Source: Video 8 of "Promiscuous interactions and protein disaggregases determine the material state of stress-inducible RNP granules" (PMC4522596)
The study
The authors examine the material properties of P bodies and stress granules, two kinds of stress-inducible RNA-protein granule, in budding yeast and human cells, and how these relate to misfolded proteins and chaperones.

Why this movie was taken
It compares a stress granule protein with a misfolding-prone protein in the same living yeast cells (Saccharomyces cerevisiae) before, during and after stress. Left panel, green: Nrp1-GFP, a stress granule (SG) protein expressed from its endogenous locus. Middle panel, red: mCherry-tagged Ubc9ts, a thermo-labile, misfolding-prone protein expressed from a plasmid. Right panel: transmitted-light view of the cells. Cells are exposed to a robust heat shock at 46°C and then returned to 25°C. Wide-field time-lapse; printed labels give the phase, time and temperature, from "before, 25˚C" to "recovery, 640 min, 25˚C". It is unsure whether the 640 min counts from the start of recovery or of the experiment. The frame interval and the length of the scale bar are not stated for the movie (5 µm in the related figure).

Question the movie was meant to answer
How are the two proteins distributed in the cells before, during and after heat shock, do they behave alike, and what do the cells do over this time?

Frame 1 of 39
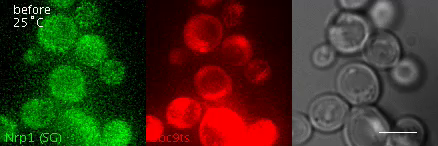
These budding yeast cells are unstressed at 25°C, and both reporter proteins are still dispersed. Nrp1, an RNA-binding protein, fills each cell as a weak, grainy haze with no distinct foci, so stress granules have not visibly assembled. Its even level between cells fits expression from its own locus. Ubc9ts is a mutant SUMO-conjugating enzyme whose fold is only marginally stable; at permissive temperature it probably stays soluble with help from chaperones. It too lacks discrete puncta, but it crowds into a rim or crescent around a dimmer interior, most likely because the large vacuole, visible as a smooth round compartment in transmitted light, excludes it. Ubc9ts abundance differs widely between neighbours, as expected from variable plasmid copy number; the brightest cells are saturated, so small aggregates there could be hidden.

At 46°C, heat should unfold Ubc9ts and overload chaperones, while translation arrest releases mRNAs from polysomes. In other work on yeast, severe heat drives both misfolded proteins and stress granule components into assemblies that disaggregases such as Hsp104 help dissolve. The experiment asks whether Nrp1 condenses alongside the misfolded protein, whether both disperse on return to 25°C, and whether the cells, some small and perhaps recently budded, resume growth.

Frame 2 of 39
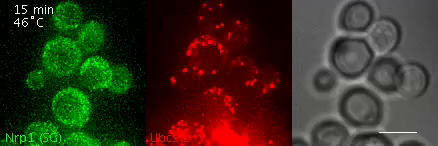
Heat has overwhelmed the folding of Ubc9ts: within 15 min at 46°C it has collapsed from a dispersed pool into many separate puncta in nearly every readable cell, including the small one, and little diffuse signal remains between them. The mutant probably unfolds, exposes hydrophobic surfaces and sticks together at many sites faster than chaperones can refold it. In the larger cells the puncta line an arc around a dark interior, so they probably form in the cytoplasm squeezed around the vacuole. The most strongly expressing cell is still saturated, which hides its aggregates.

Nrp1 lags but may already be starting to follow. Most of it is still diffuse, yet it is grainier and stronger toward the rim, with a few faint patches, some of them on Ubc9ts puncta. These are probably the first small assemblies, although the focal plane has shifted too, which could alter this texture. Misfolded protein therefore aggregates before obvious stress granules form, suggesting either that Nrp1 needs a different trigger or longer heat, or that it gathers on aggregates that are already there.

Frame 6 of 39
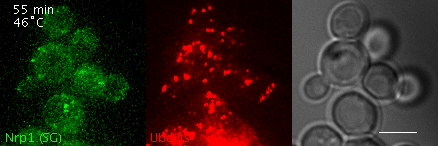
Nrp1 condenses during this interval, after Ubc9ts. By 25 min distinct foci already stud the rim of the central cell and the edge of the large lower cell; more stand out at 35 min and they persist to 55 min, consistent with stress granule assembly. About 40–50% of the Nrp1 foci lie on Ubc9ts puncta, far more than chance placement would give, notably in the lower cell, while only about a fifth of the Ubc9ts puncta carry a clear Nrp1 focus. Misfolded protein may therefore seed or trap Nrp1, as proposed from other work in which stress granule proteins were recruited to particles coated with misfolded protein (PMC4525470), though wide-field blur cannot separate mixing from close neighbours here. The surrounding Nrp1 signal also weakens, through recruitment, bleaching or the focus shift between 25 and 35 min.

Ubc9ts remains in many aggregates that look larger and brighter, partly because of that refocusing. From 35 to 55 min most keep their positions, with only slight tightening of neighbouring clusters, so aggregates probably meet and merge slowly in a crowded, possibly stiffened cytoplasm. In the central cell a dark body is now sharply visible in transmitted light. No cell visibly grows or forms a new bud, fitting heat-induced arrest.

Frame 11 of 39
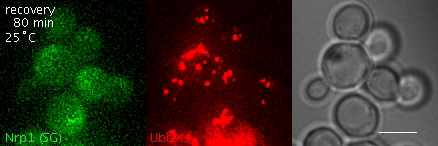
Back at 25°C, the cells gather their Ubc9ts aggregates rather than quickly dissolving them. The scattered puncta barely moved to the end of heating, but during recovery they shift and cluster. In the large lower cell, a chain of aggregates at 20 min becomes one irregular mass by 60 min, still present at 80 min; in the central cell, puncta crowd into an arc along one side. Renewed cytoplasmic mobility probably brings them together. The masses stay lumpy instead of rounding up, as expected if solid particles stick together. Small puncta also become fewer, through merging, some disaggregation or defocus; no clear diffuse pool returns.

Nrp1 behaves differently: its small foci are still common at 40 min, but most fade by 60–80 min, leaving a smoother haze, so many stress granules are probably disassembling, although the focus shifts blur fine detail. Where Ubc9ts has gathered, however, Nrp1 lingers. A bright patch overlies the lower cell's mass, and by 80 min a broader, weaker one follows the central cell's arc, perhaps because misfolded protein retains it or because both crowd the same cytoplasm beside the vacuole. No cell has visibly resumed budding. The clock restarted at cooling, so these times count from the start of recovery.

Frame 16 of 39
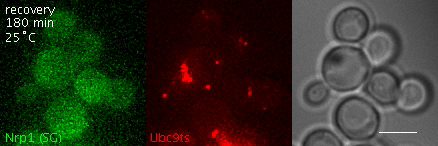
The cells are now clearing Ubc9ts aggregates as well as gathering them. In the large central cell, scattered puncta collect into one lumpy mass by about 140 min, which then changes shape without rounding and shrinks modestly by 180 min. In its right-hand neighbour, a compact cluster at 100 min stretches, separates into small pieces and largely fades. The lower cell's mass becomes a strand at 120 min, then a small remnant near the cell edge. Disaggregases such as Hsp104 with Hsp70 are probably extracting Ubc9ts for refolding or degradation. A faint haze outlines several cells but does not brighten, so a growing soluble pool is not yet evident; bleaching and defocus may contribute to the dimming.

Nrp1 foci are gone, and the lower cell's patch fades between 80 and 140 min. In the central cell, though, a soft Nrp1 patch stays on the Ubc9ts mass as it shifts along the cell edge, about 1.5 to 1.7 times brighter than elsewhere at the same depth at 100–140 min and still slightly brighter at 180 min. Misfolded protein may therefore hold some Nrp1 for as long as the aggregate lasts, though dense cytoplasm beside the vacuole could add to it.

No cell visibly buds, but growth is restarting: the small cell has widened by roughly a tenth since 80 min and is moving away from the centre of its large neighbour. Enlargement thus begins while aggregates are still being cleared.

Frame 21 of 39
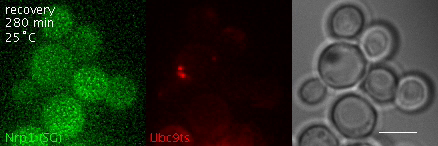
The cells are finishing most of their Ubc9ts clearance, and the central cell, with the largest deposit, lags behind. Its lumpy mass loosens, splits into two lumps by 220 min, shows several separate pieces at 260 min and is reduced to a small pair by 280 min. Breaking up into fragments fits stepwise extraction from a solid aggregate, probably by Hsp104 with Hsp70, rather than a droplet dissolving; pieces moving through focus could add to the effect. The right-hand neighbour loses its strand by 220 min, and the lower cell's edge remnant and the small cell's punctum also fade. A Ubc9ts haze still outlines several cells, but it weakens or holds instead of brightening, so removal and bleaching probably still outweigh new soluble protein. The abrupt darkening at 240 min is mostly a change in background.

Nrp1 forms no discrete foci, but a soft enrichment remains over the central mass at 200–220 min and weakens as the mass breaks up. Elsewhere its haze begins to brighten, clearly in the top cell, despite repeated imaging, so these cells are probably making protein again; the central cell's level stays flat.

Growth is now visible: the small cell and the far-right cell are each wider than at 180 min. No buds appear yet, so enlargement precedes division.

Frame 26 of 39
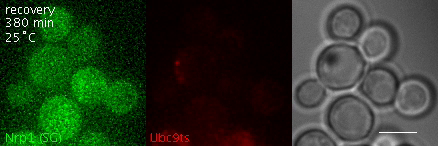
The central cell is eroding its last Ubc9ts deposit, still slowly more than six hours after cooling. Its two remaining lumps stay separate through 320 min and shrink by 340 min; by 360–380 min only one weak punctum and a faint trail are left along the cell edge. Its isolated punctum on the opposite side fades too. Lumps that neither fuse nor round up while shrinking again fit solid aggregates being taken apart gradually, probably by Hsp104 and Hsp70, although bleaching and defocus prevent a measured rate. The dark body in this cell persists apart from the fading deposit, so it is probably a separate structure, perhaps vacuolar.

The other cells are growing. The small cell is now about 30% wider than at 80 min of recovery and the far-right cell over 20% wider, whereas the central cell has hardly changed. Nrp1 stays dispersed, and its haze brightens in most cells but not in the central one; in the far-right cell the Ubc9ts haze also starts to rise, although that cell has no distinct aggregates left to feed it. Renewed translation is the likeliest source of both. Stress granules do not reform as the final misfolded protein is cleared.

No fully visible cell has budded, so the cells enlarge before they divide. A bright object appears at the lower edge by 340 min, but it is too cropped to identify as a bud.

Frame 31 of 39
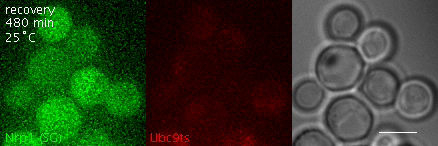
The central cell has all but finished clearing Ubc9ts. Its small edge cluster is still there at 400 min and weakens to faint specks by 420–440 min; at 480 min only a vague patch is left in place of distinct puncta. The remnants fade where they lie, without gathering again, which fits continued extraction by disaggregases, although bleaching could hide the last traces.

Meanwhile dispersed Ubc9ts is returning elsewhere. The far-right cell's haze brightens by almost half between 400 and 440 min, while the background is still steady, so it precedes the rise in background at 460–480 min. That cell had no visible aggregates left, so newly made Ubc9ts is the likeliest source. Nrp1 stays dispersed, its grain changing from frame to frame like noise, and its haze keeps brightening in every cell but the central one. That cell thus lags in clearance, growth and protein recovery together.

The large lower cell seems to be remodelling its interior: a smooth round compartment at 380 min gives way to shifting folds or partitions from 400 min onward. This is probably the vacuole becoming lobed or dividing, a possible sign of renewed activity, though focus may contribute. The small cell continues to enlarge, but no fully visible cell has budded, so division, not growth, is what still lags.

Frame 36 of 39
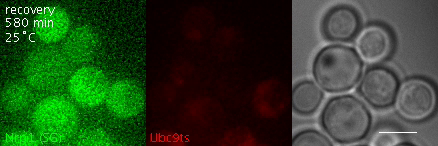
The cells now hold a rebuilt pool of dispersed Ubc9ts. Against a dark, steady background at 520–580 min the far-right cell is clearly brighter than at 440 min, and the top cell's haze has grown by more than half. In the far-right cell it forms a crescent around a dim interior by 560–580 min, like the pre-stress pattern of soluble protein excluded from the vacuole. Newly made Ubc9ts is the likeliest source, with refolded protein possibly contributing, and Nrp1's continued rise in most cells also points to resumed translation. Within this interval the Ubc9ts haze changes little, so synthesis may be roughly balanced by turnover, dilution in growing cells and bleaching. Several cells show one soft, brighter patch beside the vacuole. In the lower cell it sits in the grainy cytoplasm next to the smooth compartment, so it is probably thick cytoplasm or the nucleus, although aggregate remnants cannot be excluded, especially at the central cell's edge.

Nrp1 remains dispersed, with no foci at those patches. The lower cell's vacuole-like compartments keep rearranging, from rounded at 500–540 min to irregular at 560 min and less distinct at 580 min, though focus may contribute. The far-right cell keeps enlarging. The cropped object at the lower edge carries both reporters, so it is probably a cell, but whether it is a bud is unclear. No fully visible cell has budded.

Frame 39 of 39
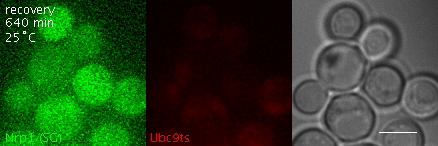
The cells end the movie with both proteins dispersed and with clear growth but no clear division. Nrp1 remains an even haze without foci, so its recovery is stable. Ubc9ts is mostly diffuse too: in the lower cell its haze lies beside a smooth round compartment that is clear again at 640 min, supporting soluble protein excluded from the vacuole. Weak patches persist at the central cell's edge, so small remnants cannot be ruled out. Ubc9ts looks far dimmer than before stress, but bleaching and changing display contrast (background rises at 620 min) prevent an estimate of how much was refolded, degraded or newly made.

The smallest cells have grown most: the small cell and the far-right cell now cover more than twice the area they had at 80 min of recovery, while the central cell is only about 5% wider. Such growth without budding is what small daughters would do if they must reach a minimum size before entering the cell cycle, though the large cells do not bud either. The object at the lower edge is now clearly a cell with a wall and internal compartment, and more of it is in view. It may be a daughter of a cropped mother, or a cell moving into the field; no bud neck is visible. The other cells remain unbudded, so division lags well behind Nrp1 dispersal, Ubc9ts clearance and the return of growth.

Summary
Before stress, the cells keep Nrp1 and Ubc9ts dispersed. At 46°C Ubc9ts fails first: by 15 min it has collapsed into many puncta, probably because unfolding outpaces chaperone capacity. Nrp1 shows faint patches at 15 min and distinct foci from 25 min; about 40–50% of these foci lie on Ubc9ts puncta, far more than chance. After return to 25°C, the cells gather Ubc9ts into irregular masses (20–140 min) while most Nrp1 foci fade by 60–80 min. Soft Nrp1 patches outlast them on the largest Ubc9ts masses, until about 140 min in the lower cell and beyond 220 min in the central cell. The masses stay lumpy, break up and shrink, as expected of solid aggregates dismantled by disaggregases such as Hsp104, which this movie does not show. Most cells lose distinct puncta by about 280 min; the central cell takes until about 480 min. Growth restarts early: the small cell is enlarging by 160–200 min and more than doubles its area by 640 min. Nrp1 rises in most cells, and dispersed Ubc9ts rises from about 300 min, first in the far-right cell, so translation has probably resumed. No clear budding follows.

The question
Both proteins are dispersed before stress (frame 1), but they do not behave alike: Ubc9ts aggregates earlier and at many more sites (frames 2–6), and Nrp1 foci disperse hours sooner (frames 8–11, against frames 21–31 for Ubc9ts). They are linked in space: Nrp1 foci favour Ubc9ts puncta, and Nrp1 lingers on the big masses (frames 11–18). This fits misfolded protein acting as a scaffold (PMC4525470), but wide-field images cannot show mixing, and dense cytoplasm beside the vacuole could add to the late patches. The cells grow from about frames 15–17 onward, while aggregates remain, and have not clearly budded by 640 min. The clock restarts at cooling, so 640 min counts from recovery. In a companion recording of the same study, wild-type cells lose most Nrp1 foci within about an hour of cooling, whereas cells lacking Hsp104 keep many to the end; other work also finds that stress granules formed at 46°C need Hsp104 to disassemble (PMC8153170). Focus shifts, saturation, bleaching and changing background prevent exact clearance rates or the fate of Ubc9ts. Only a few cells are followed, without an unheated control.

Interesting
1. Cells enlarge without budding, most in the smallest: the small cell's area grows about 2.4-fold and the far-right cell's about 2-fold between 80 and 640 min of recovery, and neighbours are pushed apart. Growth restarts hours before any cell-cycle entry, perhaps because small daughters must first reach a minimum size. Confidence in the growth is high, and in the explanation low. Test: measure volumes in z-stacks with bud-neck and Whi5 markers, alongside unheated cells imaged identically.

2. The central cell clears Ubc9ts last, widens by only about 5%, and its Nrp1 level stays flat while Nrp1 rises in the other cells. It also contains a dark body, sharp from 35 min of heating and probably present at 15 min. A large deposit may exhaust disaggregation capacity and delay translation, or this cell may be damaged. The lag is clear, but it is one cell and its cause is a guess. Test: relate aggregate load to clearance time, growth and new protein synthesis in many cells, with Hsp104 levels, a vacuole dye and a viability dye.

3. Nrp1 foci vanish by 80 min, yet a soft Nrp1 patch follows the central Ubc9ts mass as it moves and fades as it breaks up. Large aggregates may hold stress granule protein long after free granules dissolve. Confidence is moderate, because cytoplasm crowded beside the vacuole could look similar. Test: image Nrp1, Ubc9ts and an inert cytosolic marker in three dimensions, and measure Nrp1 exchange on the masses by photobleaching.

